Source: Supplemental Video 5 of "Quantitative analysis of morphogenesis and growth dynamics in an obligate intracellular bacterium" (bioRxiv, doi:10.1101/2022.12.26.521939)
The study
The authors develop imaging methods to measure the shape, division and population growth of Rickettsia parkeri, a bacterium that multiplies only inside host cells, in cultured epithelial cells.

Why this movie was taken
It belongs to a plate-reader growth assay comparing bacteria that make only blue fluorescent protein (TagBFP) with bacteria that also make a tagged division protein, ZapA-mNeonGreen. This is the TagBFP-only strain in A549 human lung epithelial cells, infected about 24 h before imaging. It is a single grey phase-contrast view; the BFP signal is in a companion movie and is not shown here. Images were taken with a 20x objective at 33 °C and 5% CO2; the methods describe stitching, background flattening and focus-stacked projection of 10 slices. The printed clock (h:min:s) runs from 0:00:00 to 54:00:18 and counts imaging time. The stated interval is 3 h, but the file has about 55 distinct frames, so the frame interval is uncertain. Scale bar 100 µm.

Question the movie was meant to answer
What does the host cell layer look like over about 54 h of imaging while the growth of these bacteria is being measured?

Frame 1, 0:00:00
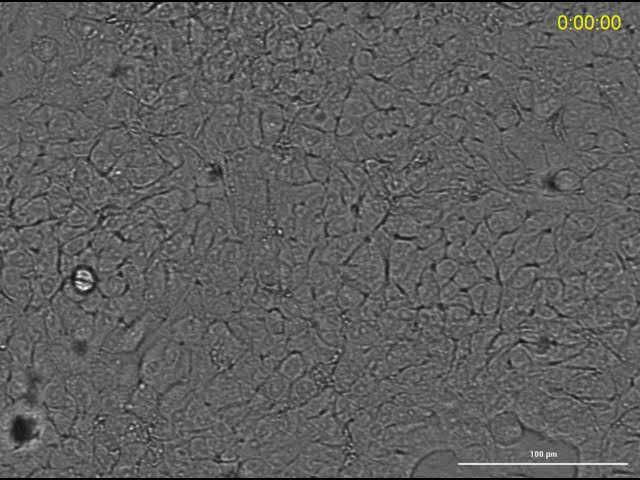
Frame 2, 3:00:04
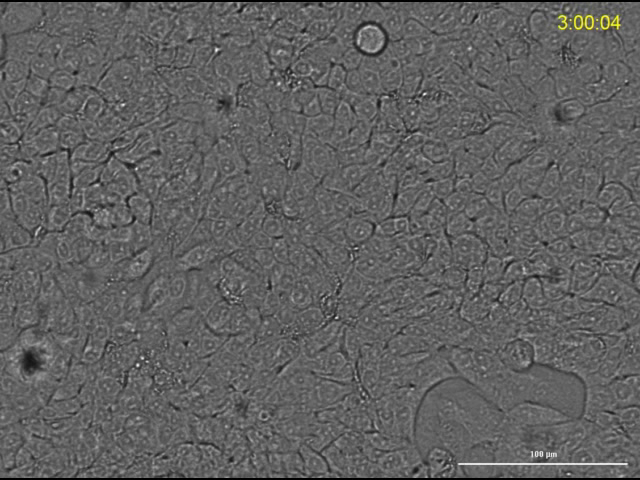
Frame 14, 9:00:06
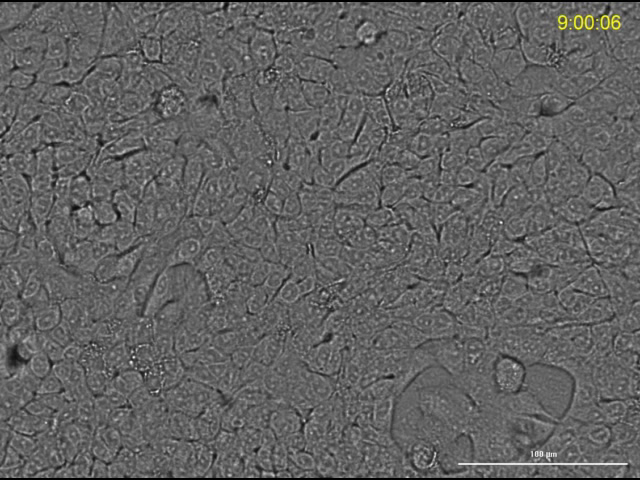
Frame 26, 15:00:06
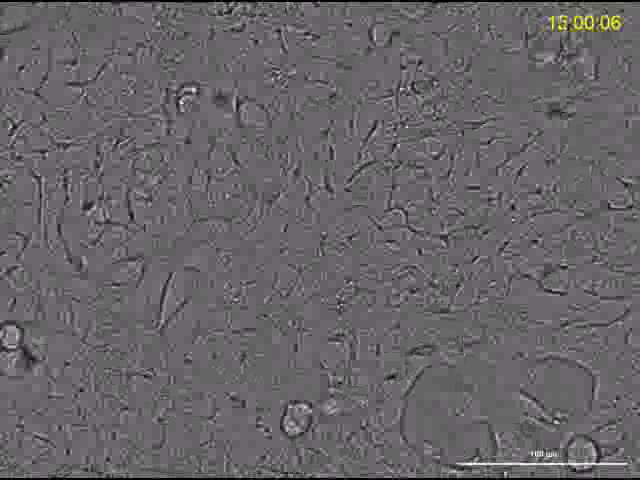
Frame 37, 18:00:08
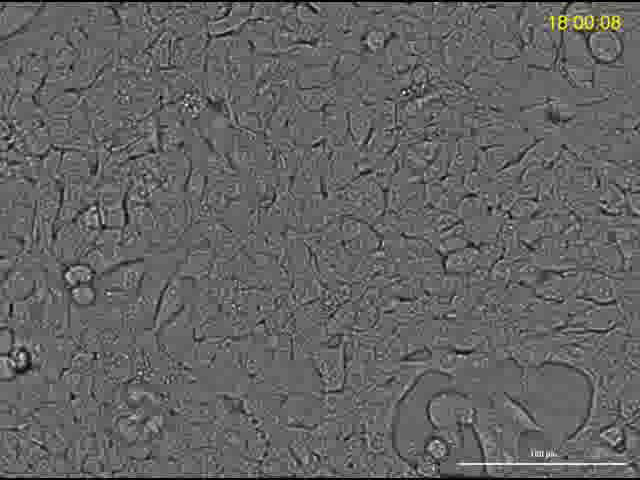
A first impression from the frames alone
The later death focus lies where the first refractile cell sat, and its patch was already domed and dark-seamed at 3 h. Seen: correcting for the roughly 40 µm shift with the fixed dark spots puts the banded refractile cell of 0 h almost exactly at the centre of the later left group. At 3-9 h this spot is a small patch of bright, tall-looking cells with unusually thick dark seams. A bright cell persists there through 24 h, and neighbours round around it from 27 h. Inference: the patch was in a different state about a day before visible loss, perhaps an early infection focus, a crowded spot or a corpse retained in the sheet. Similar dark seams spread across the right side by the end, so this look may precede rounding.

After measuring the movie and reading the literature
Host cells round up over an infection focus
The one spot where lung cells later round up as a group does lie near a shiny cell seen at the start, but its dark cell borders at 3 h are not a reliable warning sign; a local rise in bacterial fluorescence from about 12-18 h fits better, if the two movies show the same field, which could not be proved.

What could not be shown comes first. The bacterial (BFP) movie could not be proved to show the same field as the phase movie, there is no uninfected control, and BFP at 3-9 h is near background. The finding concerns one group of cells in one field.

The first reader proposed that the patch of A549 cells that rounds up on the left had been marked a day earlier, by a refractile cell at 0 h and by dark seams at 3-9 h. The position is nearly right. Registration moves the view about 41 um between 0 and 3 h. The 0 h cell then lies inside the later group, but 12-18 um from its 30-54 h centroid and about 25 um from its brightest part. A small bright cell persists near its position to 33 h; the conspicuous round cell of 21-24 h is another object, which appears 30 um south at 18 h.

The seams are real but not special: 90th-95th percentile among neighbourhood maxima, lower once the 0 h cell is masked, and present at 0 h. Of the 16 strongest early seam peaks, only 4 reach the 90th percentile of later rounding, 3 of them on the left; several lose few cells. The weak field-wide link to rounding at 27-33 h (rho 0.24) drops to 0.15 (p 0.07) without the left side, and to zero for later rounding. Video 7 shows no link for 27-33 h but a weak one for 36-54 h (rho 0.28), which counts in the seams' favour.

Assuming shared coordinates, bacterial signal fits better, though not cleanly. The strongest BFP rise at 18-30 h lies within 16 px of the main rounding peak, 9-15 h before clear multi-cell rounding at 27-30 h if counted from its 12-18 h emergence. BFP peaks at 18-24 h lie near 3 of 6 main rounding peaks here and 2 of 6 in Videos 7/8, against about 0.6 expected; for rounding at 27-33 h here only 1 of 6 matches, and other windows give 0-3. The field-wide correlation is weak, and three of six BFP peaks did not become strong rounding sites.

The paper plots only summed BFP for this experiment; its other panels show rounding and bright foci rising together without comment. Focal extrusion of infected epithelium is established for Listeria (PMC9257086).

Seen: location, seams, rounding, a BFP peak at matching coordinates. Untested: cause, mechanism, and what the 0 h cell was. Verdict: location roughly confirmed; exact centring and doming not; an infection focus is likely for this group from about 12-18 h; dark seams as a predictor are not supported.

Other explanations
1. CROWDED OR WEAKLY ADHERENT PATCH sheds cells irrespective of infection (about 20%; may also contribute). For: seams were there at the start; early seams correlate with rounding at 27-33 h (rho 0.23-0.24, toroidal-shift p<0.003), and in Video 7 with 36-54 h (rho 0.28, p<0.002). Against: without x<200 the main-movie value falls to 0.15 (p 0.07) for 27-33 h and 0.00 for 36-54 h; Video 7 gives 0.07 (p 0.25) for 27-33 h. The seam map does not follow BFP (rho -0.09).
2. DARK SEAMS AS A GENERAL EARLY WARNING (about 8%). Of the 16 strongest early seam peaks, 4 reach the 90th percentile or more of later rounding, and 3 of those 4 belong to the left area; 4 are below the 20th or at it (7th, 3rd, 18th) or below the 30th (two at 29th). Some peaks may be granular clumps. Among the three largest late foci, early seam ranks were 51st, 48th and 85th. Meets the reader's own refutation criterion.
3. 0 h CELL AS FOUNDER: corpse or infected cell seeding the focus (about 7%). Outer size about 15 um against 20 um for a mitosis-like cell at 3-6 h; division, extrusion and floating cannot be separated at 3 h steps. Other bright objects first seen at 0-3 h fall at the 9th, 61st and 85th percentile of later rounding (1 of 4 positions above the 90th, this one).
4. REGISTRATION ARTEFACT in the phase movie (<3%): excluded by whole-field correlation.

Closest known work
NEAREST OPENED: PMC9257086: infected MDCK foci (Listeria) are squeezed by neighbours and extruded in mounds by about 24 h, and infected cells ultimately die. Same: focal loss over an infection focus in an epithelial sheet. Different: bacterium, cell line, times; no phase-contrast precursor; no mechanics here. Left as new: only one R. parkeri/A549 example with approximate timing, and an unsupported seam precursor.
PMC12571905 (opened): crowded MDCK cells show a junction brightness change of about 6.5 min before extrusion. Same: junction appearance precedes loss. Different: minutes not a day, bright not dark, uninfected.
PMC11838505 (search abstract only): Listeria foci from single infected cells; follows bacterial growth, not host rounding.
PMC11796396 (abstract only): R. parkeri cell-to-cell spread; not about host rounding as far as the abstract shows.

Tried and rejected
Phase-BFP cross-correlation for field identity: no peak for 5/6; worked for 7/8 only late. BFP self-registration: early zero-lag peak is fixed pattern and vignetting; isolated BFP spots move, so cannot register the 41 um step. First seam ranking counted the 0 h cell's own ring, and its pooled 'local max' percentile was wrongly compared; I use per-time neighbourhood ranks and masked values. Frames at 12-24 h are macroblocked, so seam values there were not relied on. In the peak-matching control, counts varied with the time window: 1-3 of 6 in 5/6 and 0-2 of 6 in 7/8.

